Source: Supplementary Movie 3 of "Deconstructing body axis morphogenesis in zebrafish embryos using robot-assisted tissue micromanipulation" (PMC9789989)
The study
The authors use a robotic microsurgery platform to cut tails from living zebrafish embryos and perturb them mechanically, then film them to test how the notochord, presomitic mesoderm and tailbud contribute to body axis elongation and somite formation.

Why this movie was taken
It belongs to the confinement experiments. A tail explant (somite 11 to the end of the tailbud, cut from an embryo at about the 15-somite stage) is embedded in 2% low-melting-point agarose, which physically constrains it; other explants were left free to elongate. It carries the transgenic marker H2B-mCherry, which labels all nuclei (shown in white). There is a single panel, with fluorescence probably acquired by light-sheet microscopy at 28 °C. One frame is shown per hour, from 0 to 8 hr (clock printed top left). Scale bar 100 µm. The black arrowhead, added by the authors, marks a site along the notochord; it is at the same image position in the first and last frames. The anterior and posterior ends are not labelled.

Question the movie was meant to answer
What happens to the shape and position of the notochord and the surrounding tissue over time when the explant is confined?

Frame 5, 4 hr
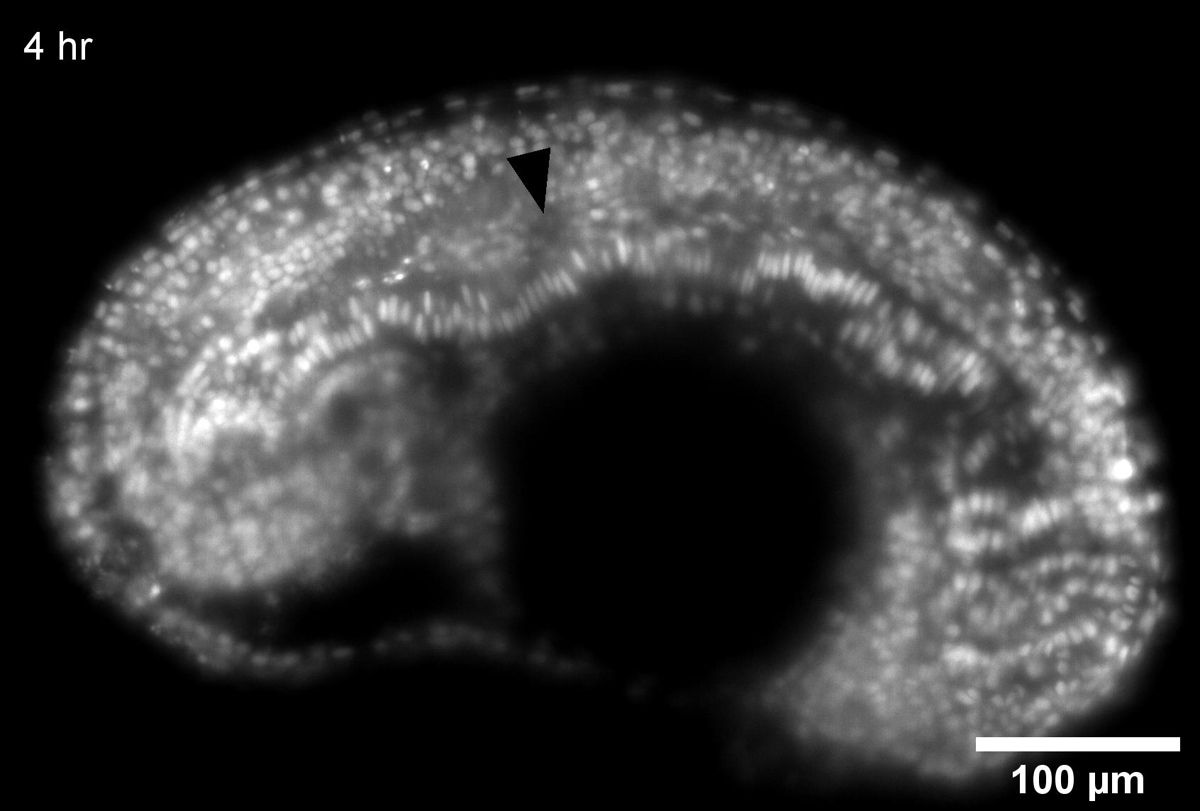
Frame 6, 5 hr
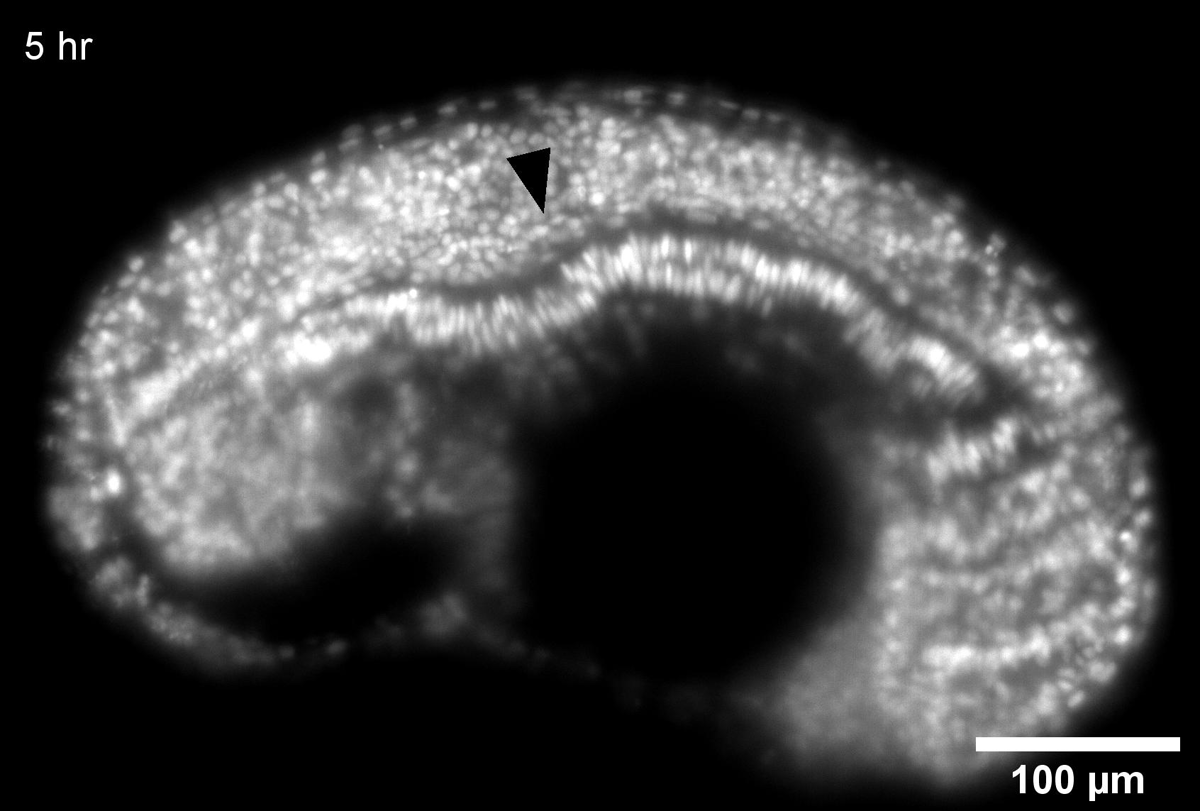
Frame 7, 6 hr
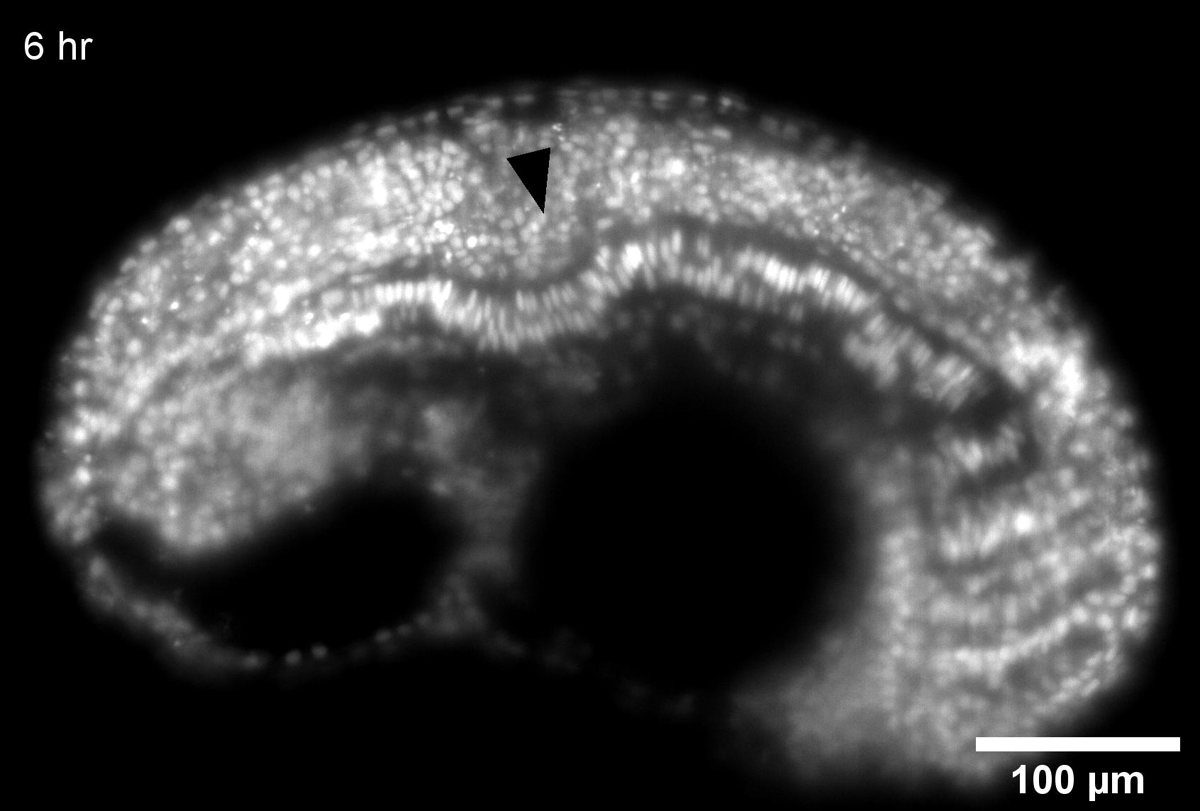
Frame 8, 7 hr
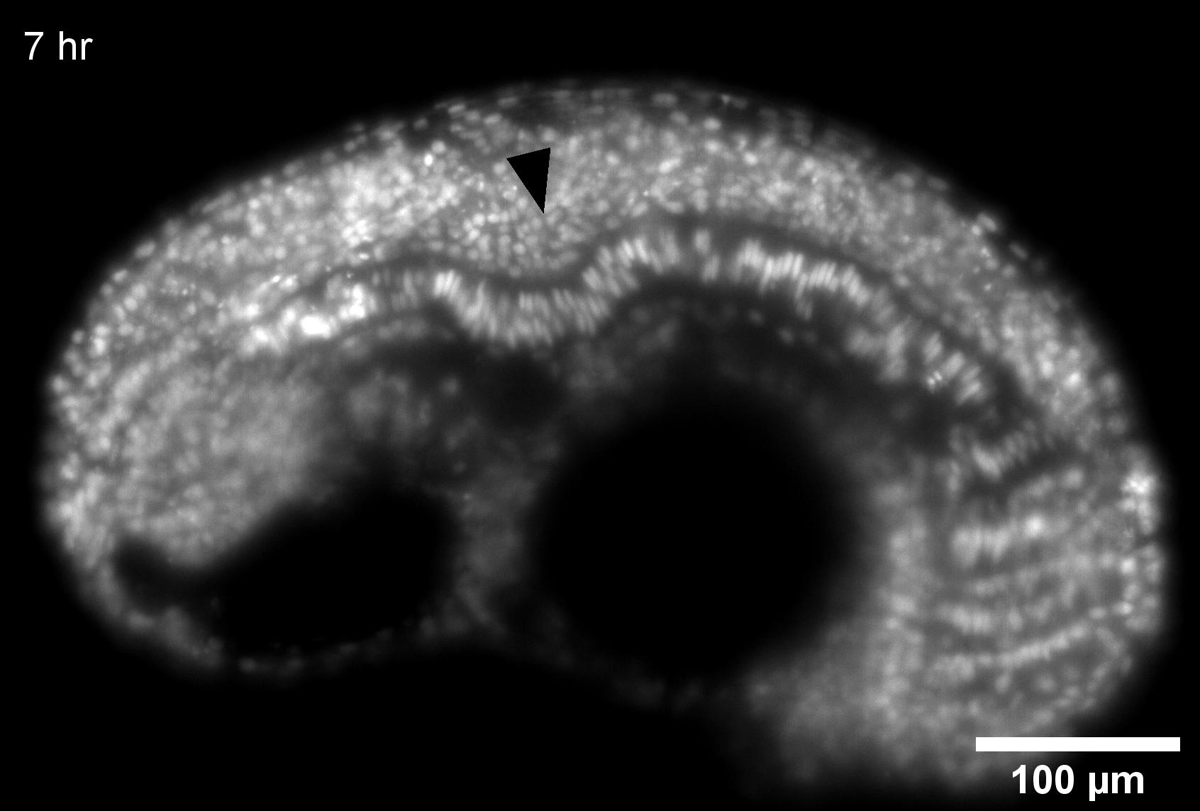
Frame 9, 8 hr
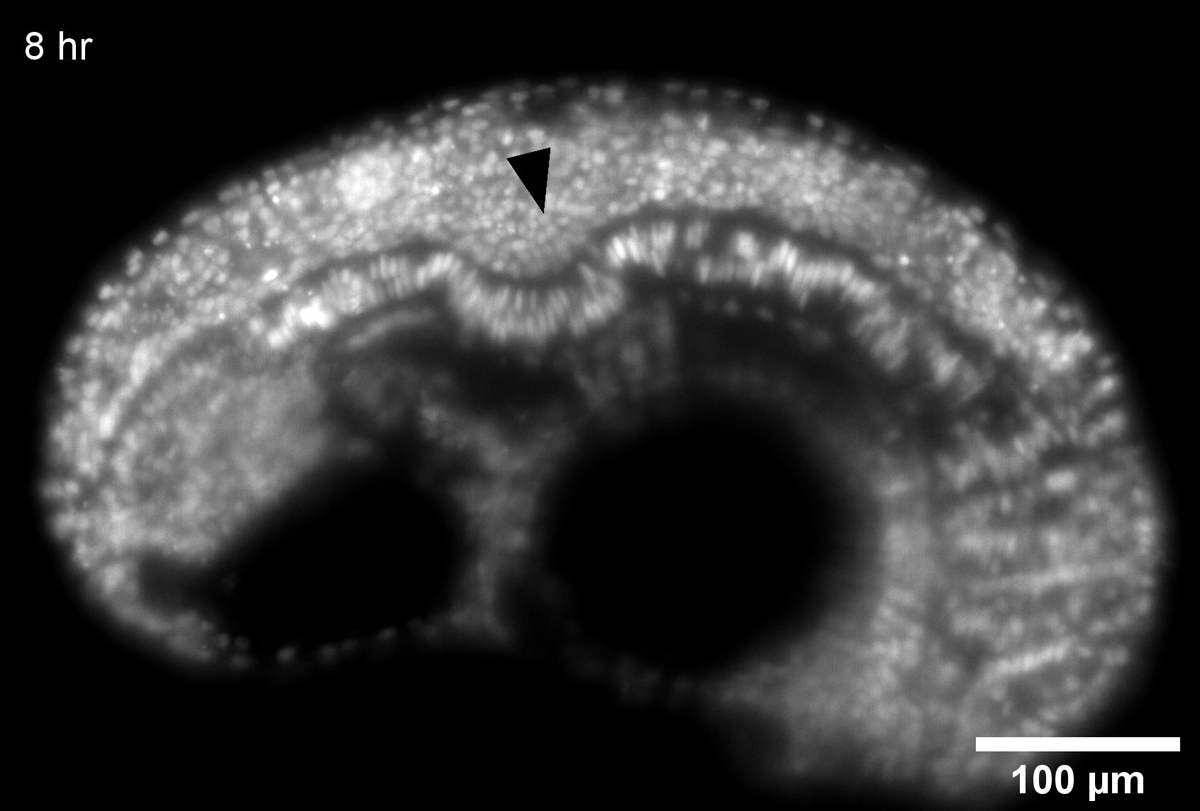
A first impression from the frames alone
The buckle appears to co-migrate with the edge of the probable yolk remnant. Seen: the trough lies roughly above the boundary between tailbud-end ventral tissue and the dark hollow. From 4 to 8 hr that boundary also shifts anteriorly, by roughly 20 µm by eye, similar to the trough. Inference: the fold may be positioned by a step in ventral support, buckling where the rod passes from mesoderm to soft yolk or a gap and moving as that step moves. This would explain the choice of site and its migration without an intrinsic soft spot in the notochord. Correlation in one explant does not show cause.

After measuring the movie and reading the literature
Notochord fold and yolk edge drift headward together
In one gel-trapped zebrafish tail piece, the fold in the notochord and the tail-side edge of the dark, probably yolk-filled space below it both drift headward between 4 and 8 hours, but not in step, and whether one causes the other was not tested.

What was not tested comes first: no one moved or removed the yolk, no cells were tracked, and only one explant could be measured over time. Cause is therefore open.

A zebrafish tail piece set in gel cannot lengthen, but its notochord keeps growing and folds ventrally. The first reader proposed that the fold sits at, and moves with, the tail-side edge of the dark space below, probably yolk.

The shared drift is real but approximate, in 1 of 1 explant. The trough moves headward by a net 13-29 µm, depending on how it is located; individual hourly steps are headward in only 2 to 4 of 4 intervals across estimators. The deep part of the dark edge moves 18-35 µm the same way, and the edge is headward at 5 of 5 levels measured. The outline stays put, so this is not stage drift. The space shrinks from its roof and tail side while its anterior wall is nearly fixed.

The two do not move in step. From 2 to 4 h the edge advanced about 20 µm while a weak incipient bend stayed near 512 px. In the strip 54-78 µm below the notochord, the edge later outran the trough and tissue entered beneath it. Dense tailbud-side tissue retreated about 53 µm tailward at y=440-480. Other measurements did not help my reading: the 34-54 µm strip showed no filling, the dense edge was non-monotonic higher up, and signal just under the fold fell late, which could be a moving soft spot. Nuclear brightness is not stiffness and focus varies.

Could yolk choose the starting site? At 4 h bend and edge nearly coincide. By eye, the fold lies near the posterior yolk margin in 2 of 3 other published embedded explants (Fig 2g/h; peer-review Fig R1) and over the middle of yolk-like granules in 1 of 3 (Supp Fig 9a). None of 3 other movies opened shows an embedded explant.

The paper already reports ventral buckling in every embedded explant, its level at the first somite formed after embedding, and anterior migration. That somite may lie at the yolk margin, so the landmarks are confounded. I found no yolk-edge analysis in what I examined; Supp Fig 8, an early stage, was not viewed. A gap between notochord and endoderm is known from normal development (PMC8863375). What remains new is one position measurement in one explant.

I favour parallel processes (about 50%): posterior growth folding the notochord while the yolk shrinks. This is inference.

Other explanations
1. Yolk margin helps choose where the fold STARTS, not its later migration (about 20%). For: bend about 511 px and edge about 505 px at 4 h; ventral direction in all embedded explants; fold near the posterior yolk margin in 2 of 3 other embedded explants by eye. Against: 1 of 3 has it over the middle of yolk-like granules; the authors tie the site to the first somite formed after embedding, which may be at the same level (confounded).
2. Moving yolk edge drives migration, the reader's full model (about 12%). For: similar net displacement; close positions; softer-looking wedge under the fold late. Against: 2-4 h dissociation, edge outrunning trough, opposite movement of dense tissue edge.
3. Reverse causation, fold squeezes yolk (about 8%). For: roof sinks 36 µm as the fold deepens. Against: edge moves before a deep fold; roof sinks at x=690, away from the trough.
4. Focus or slice change as the main cause (about 10%). For: frame 5 visibly differs; the hull trough jumps back 18 px from 5 to 6 h. Against: edge trend at 5 of 5 levels, stable outline.
The wedge beneath the fold could be a lumen or normal notochord-endoderm separation (PMC8863375); nuclei alone cannot say.

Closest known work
Nearest: PMC9789989 (source, opened): same fold, ventral direction and anterior migration. What is left as new is only the measured position of the yolk edge relative to the fold, in 1 explant. PMC8327291 (opened by keyword): anterior notochord expansion and posterior addition exert axial force; no confined buckle or yolk-edge link in the passages returned. PMC11845790 (opened by keyword): yolk surface gives some mechanical support before tail eversion; concerns elongation, not buckling. PMC8863375 (opened by keyword): somite maturation separates notochord from endoderm/yolk, opening a ventral midline cavity, also in agarose-held trunk explants; the notochord moves dorsally rather than folding ventrally, but it is a precedent for a nucleus-free gap. PMC7012607, PMC6981171 (not opened, abstracts only): dstyk loss gives spine curvature or a wavy notochord sheath; an intrinsic cause.

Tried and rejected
Minimum-cost path tracing failed at 7 h (jumped to dorsal tissue); that value was discarded. Guided centroid and dark-line tracking replaced it; the dark line at 4 h and the band near x=690 at 4 and 8 h are unreliable, so notochord length was not used as evidence. Maximum curvature was rejected as a trough marker because it jumps to the anterior flank (550-590 px). Patch phase correlation was rejected (shifts up to 59 px, inconsistent signs); outline used instead. Connected-region void area failed because the void joined the background. Steepest-drop positions in shallow strips were noisy and not used. Seven searches found no yolk-edge/buckle report.

